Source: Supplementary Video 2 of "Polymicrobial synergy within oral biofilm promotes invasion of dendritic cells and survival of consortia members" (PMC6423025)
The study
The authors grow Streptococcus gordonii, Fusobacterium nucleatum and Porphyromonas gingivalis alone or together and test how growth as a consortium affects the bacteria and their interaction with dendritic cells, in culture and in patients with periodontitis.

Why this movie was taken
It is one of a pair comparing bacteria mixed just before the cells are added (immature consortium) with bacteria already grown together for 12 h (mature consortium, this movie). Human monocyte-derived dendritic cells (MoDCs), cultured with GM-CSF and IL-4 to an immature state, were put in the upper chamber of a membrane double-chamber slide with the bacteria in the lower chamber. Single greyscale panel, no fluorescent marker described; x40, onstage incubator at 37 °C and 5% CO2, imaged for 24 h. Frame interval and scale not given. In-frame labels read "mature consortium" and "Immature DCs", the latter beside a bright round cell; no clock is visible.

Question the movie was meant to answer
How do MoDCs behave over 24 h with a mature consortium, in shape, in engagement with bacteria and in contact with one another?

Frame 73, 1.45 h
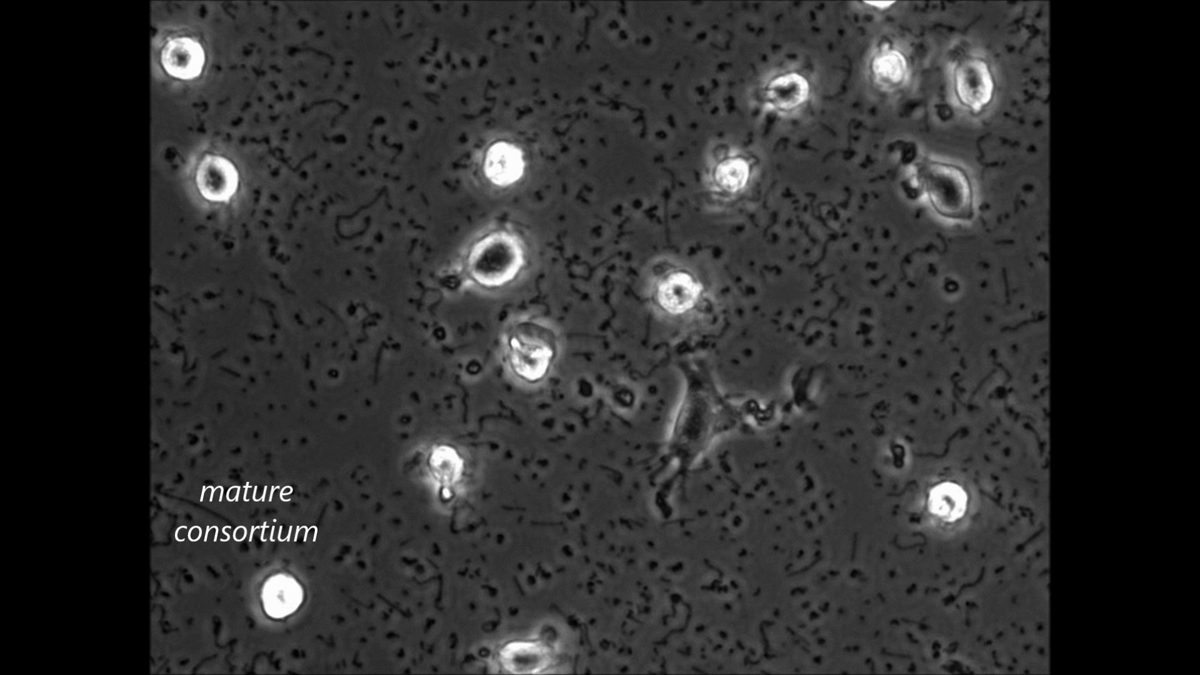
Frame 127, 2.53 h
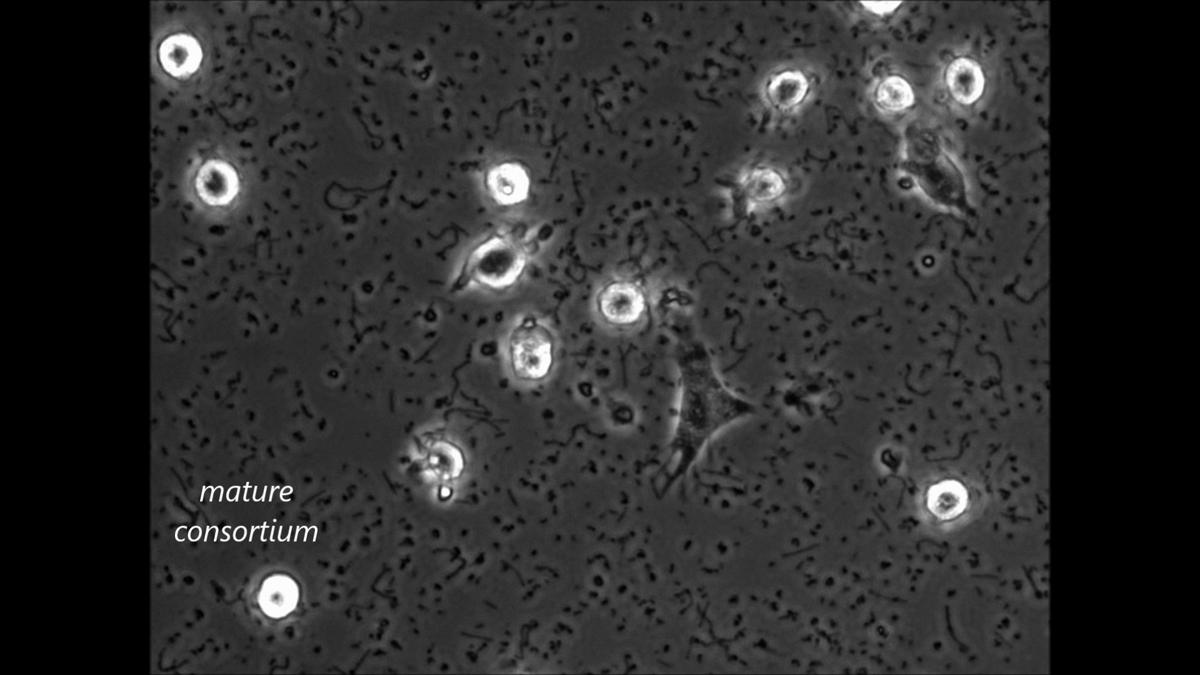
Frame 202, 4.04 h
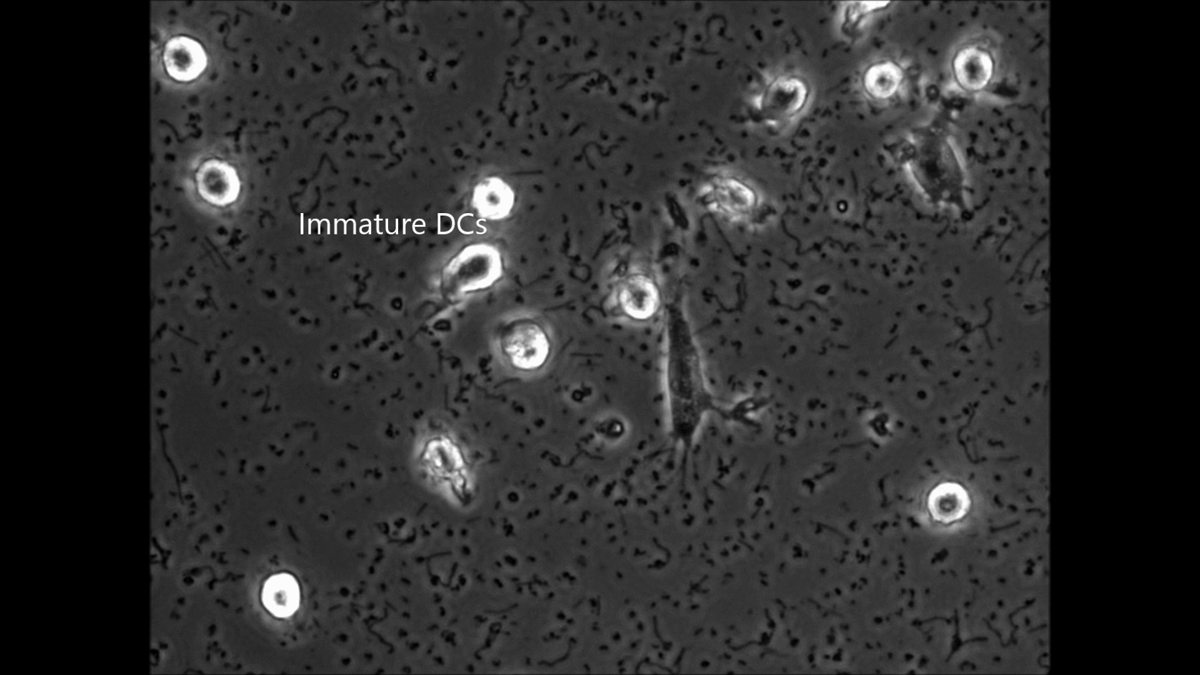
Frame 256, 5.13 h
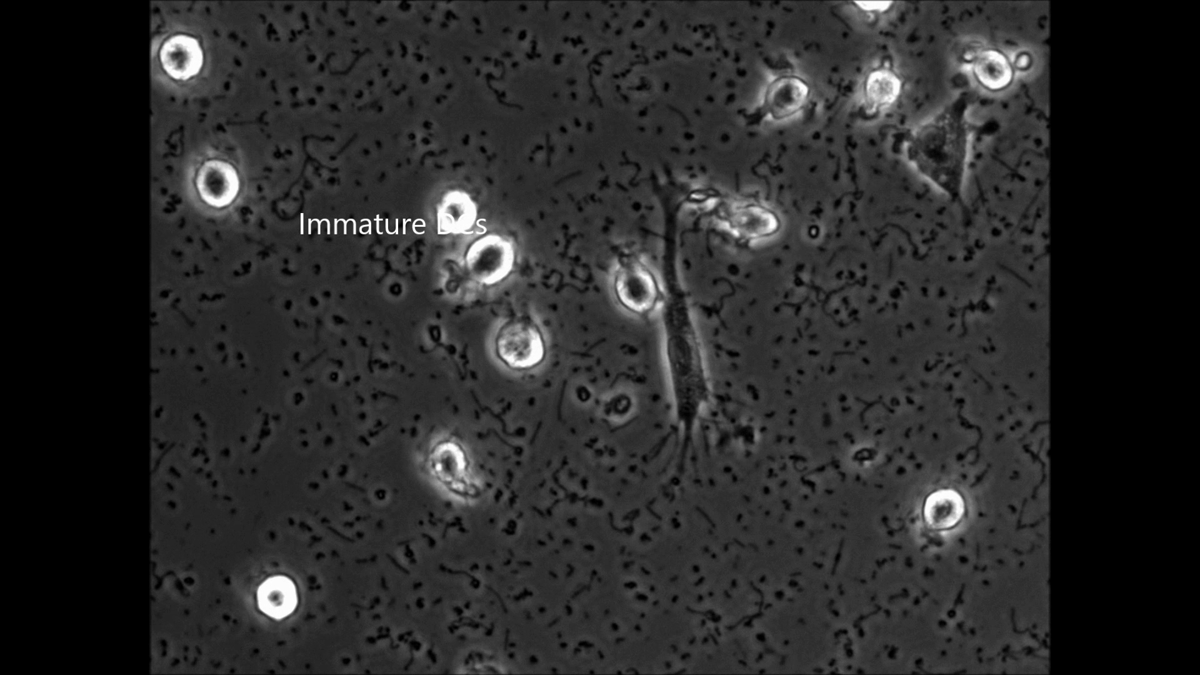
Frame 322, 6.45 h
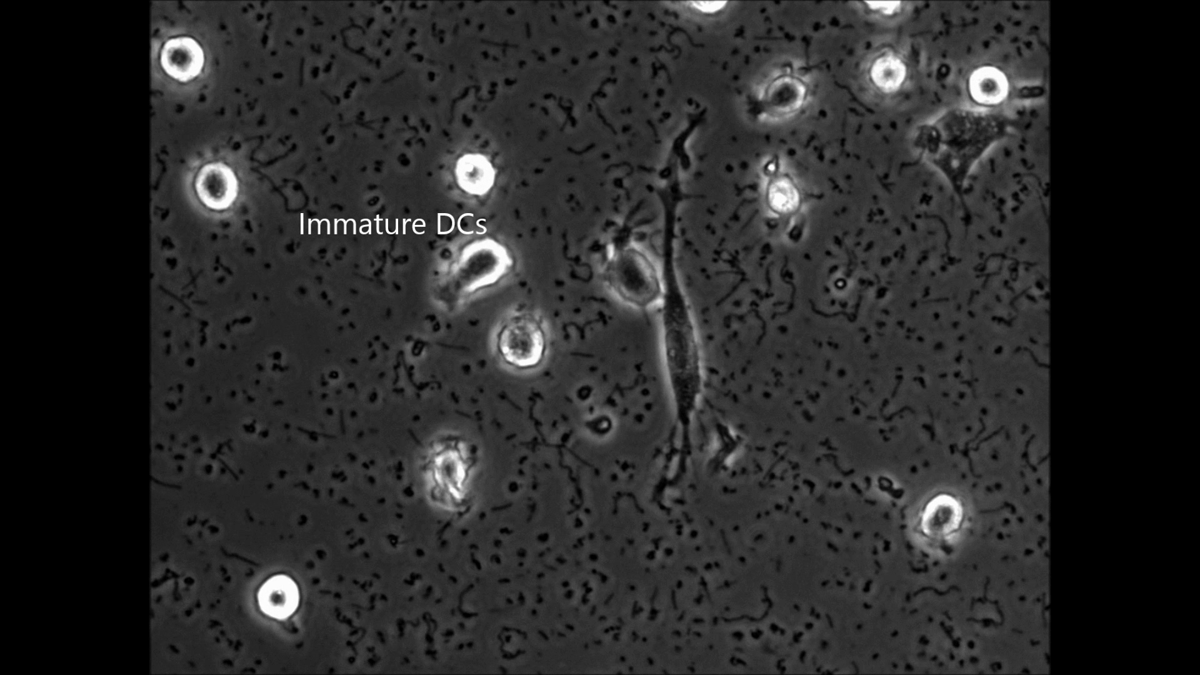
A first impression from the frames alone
A small phase-dark body may move and ruffle on its own for about 22 h, as an anucleate cell fragment would. Seen: a dark body, at most about one round-cell diameter long, keeps switching between strip, ring, star and branched outlines. It seems to pass from one flank of the spindle MoDC to the other at about 7-8 h, lies under the triangle at about 9.6-12.5 h, then travels away toward the lower-left cell by 19-24 h. It never acquires a bright cell rim and never disperses. Established: anucleate leukocyte fragments can crawl and ruffle. Inference: this is a cytoplast or shed ruffling process that still has working actin. That would matter because such a fragment could sample and carry bacteria away from its parent cell. Weak points: its origin is not seen, other dark bodies lie nearby early on, and one continuous identity is assumed between sampled images.

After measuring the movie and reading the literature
Small cell-like scrap stays active all day
In one movie of dendritic cells with bacteria, one small dark body with no visible nucleus keeps ruffling, changing shape and wandering for about 24 hours, as a living piece of cell would, although where it came from, whether it truly lacks a nucleus, and whether it stays the same body through one 36-minute encounter cannot be told.

Untested first: no nuclear dye was used, the body's birth precedes the movie, and its identity is unproved through frames 355-385 (about 0.6 h), when it meets the tail of the spindle cell and a similar body leaves on the other side. Passing underneath is simplest; fusion followed by new shedding would look alike. Everything below concerns one body in one movie.

The observation itself is real and lasts longer than first stated. The body lies free in the first image and is still active in the last. The file holds 241 distinct images about 6 min apart; I inspected crops for 240, and 225 gave a usable outline.

It behaves like living cytoplasm. It folds into rings, opens into fans and crosses, and pushes out thin grey sheets with bright upturned edges, changing outline between consecutive images. Its dark area does not shrink over the day. It ends about nine round-cell diameters from its start, while two reference cells move about 7 and 13 px. A nearby ring that later becomes a dark sphere drifts and swells without ruffling.

Some measurements went the other way. The inert ring and sphere also drifted, about 30 px in 2.6 h and 44-65 px in 9 h, so part of the body's displacement may be passive. In its late journey, however, it covered about 144 px while the sphere moved about 13. Correlation and pixel occupancy did not separate it from loose bacteria. Compactness did: a dark piece of at least 250 px2 occurs in 87% of 82 body windows and 5.9% of 1,500 random fields, although the body windows were hand-centred.

I favour an anucleate host-cell fragment, about 65%. Its compact area is about a quarter of a round cell's and no nucleus or thick body appears. A small thin intact cell is the main rival. A second, smaller body also changes shape, but with only 55 px net movement. None was found in the companion movie, which was only sampled, so no link with the mature consortium is claimed.

The passages, figures and supplement examined do not mention it. Motile anucleate bodies are known: blebbisomes are nearest, with neutrophil cytokineplasts and cytoplasts. What may be new is the dendritic-cell setting and the day-long activity. A nuclear dye, a membrane dye and labelled bacteria would decide it.

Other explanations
1. A small thin intact cell (contaminating lymphocyte, small DC), about 20%. For: behaviour is fully cell-like. Against: its compact dark area (383 px2) is about a quarter of a round cell (42 px diameter, about 1,385 px2), with no visible nucleus and no rounding in 24 h. A nuclear dye is needed; cannot be run.
2. A bacterial aggregate moved by cells or flow, about 7%. For: same contrast, correlation (0.47 v 0.42) and occupancy (0.66 v 0.68) do not separate them, inert bodies drift too. Against: folded sheets, cohesion, compact size rare in fields (5.9%). Labelled bacteria needed; cannot be run.
3. Platelet or platelet clump, about 4%. For: common in blood-cell preparations (established). Against: span up to about 70 px, wider than a round cell, active all day.
4. An MoDC process on an unseen tether, about 4%. For: touches the spindle's side arm or lower end at frames 97-341. Against: free before and late.
5. Different bodies joined by the tracking, about 20%, compatible with 1-3 and with the main explanation. Each part alone still shows about 7 h and about 16 h of activity.
6. Stage drift, focus or repeated frames: excluded as the cause of the shape change and of the 387 px shift; local passive drift is not excluded as a contributor.

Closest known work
Nearest, PMC11906356 (passages read), blebbisomes: anucleate bodies averaging 10 um, up to 20 um, released by motile human and mouse cells and moving independently. Same: size class by rough comparison, autonomous activity. Differs: marked blebbing rather than sheet-like ruffling; nuclear and mitochondrial labels; the passages name cancer cells, fibroblasts and cardiomyocytes.
PMC3694118 (passages read): phase-contrast of human blood leukocytes; neutrophils cut monocytes into nucleated and anucleate parts; cites cytokineplasts, motile cytoplasts from human neutrophils. Differs: origin seen, minutes to tens of minutes.
PMC13419584 (passages read), preprint: motile neutrophil cytoplasts in mouse lung (0.12 um/s), associated with Pseudomonas. Differs: neutrophils, in vivo, nuclear label.
PMC13105093 (opening only) neutrophil cytoplasts after NETosis; PMC4552846 (opening only) cut leukocyte fragments bleb.
Left as new, if the identification holds: one such body in a human MoDC culture with oral bacteria, active for about a day. Two searches aimed at dendritic-cell fragments returned none; they cover titles and abstracts only.

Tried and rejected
First automatic tracker and first segmentation returned nothing usable; the second peak finder was used only to check hand anchors and was not trusted near cells. Correlation and dark-pixel occupancy failed to separate the body from bacteria. First field control was spoiled by dark image edges and replaced by a local-background version. The same-image ring and later dark sphere were considered as the same kind of thing and rejected: they drift and swell without ruffling. A bacterial-carriage claim was dropped: nothing was seen to support it.

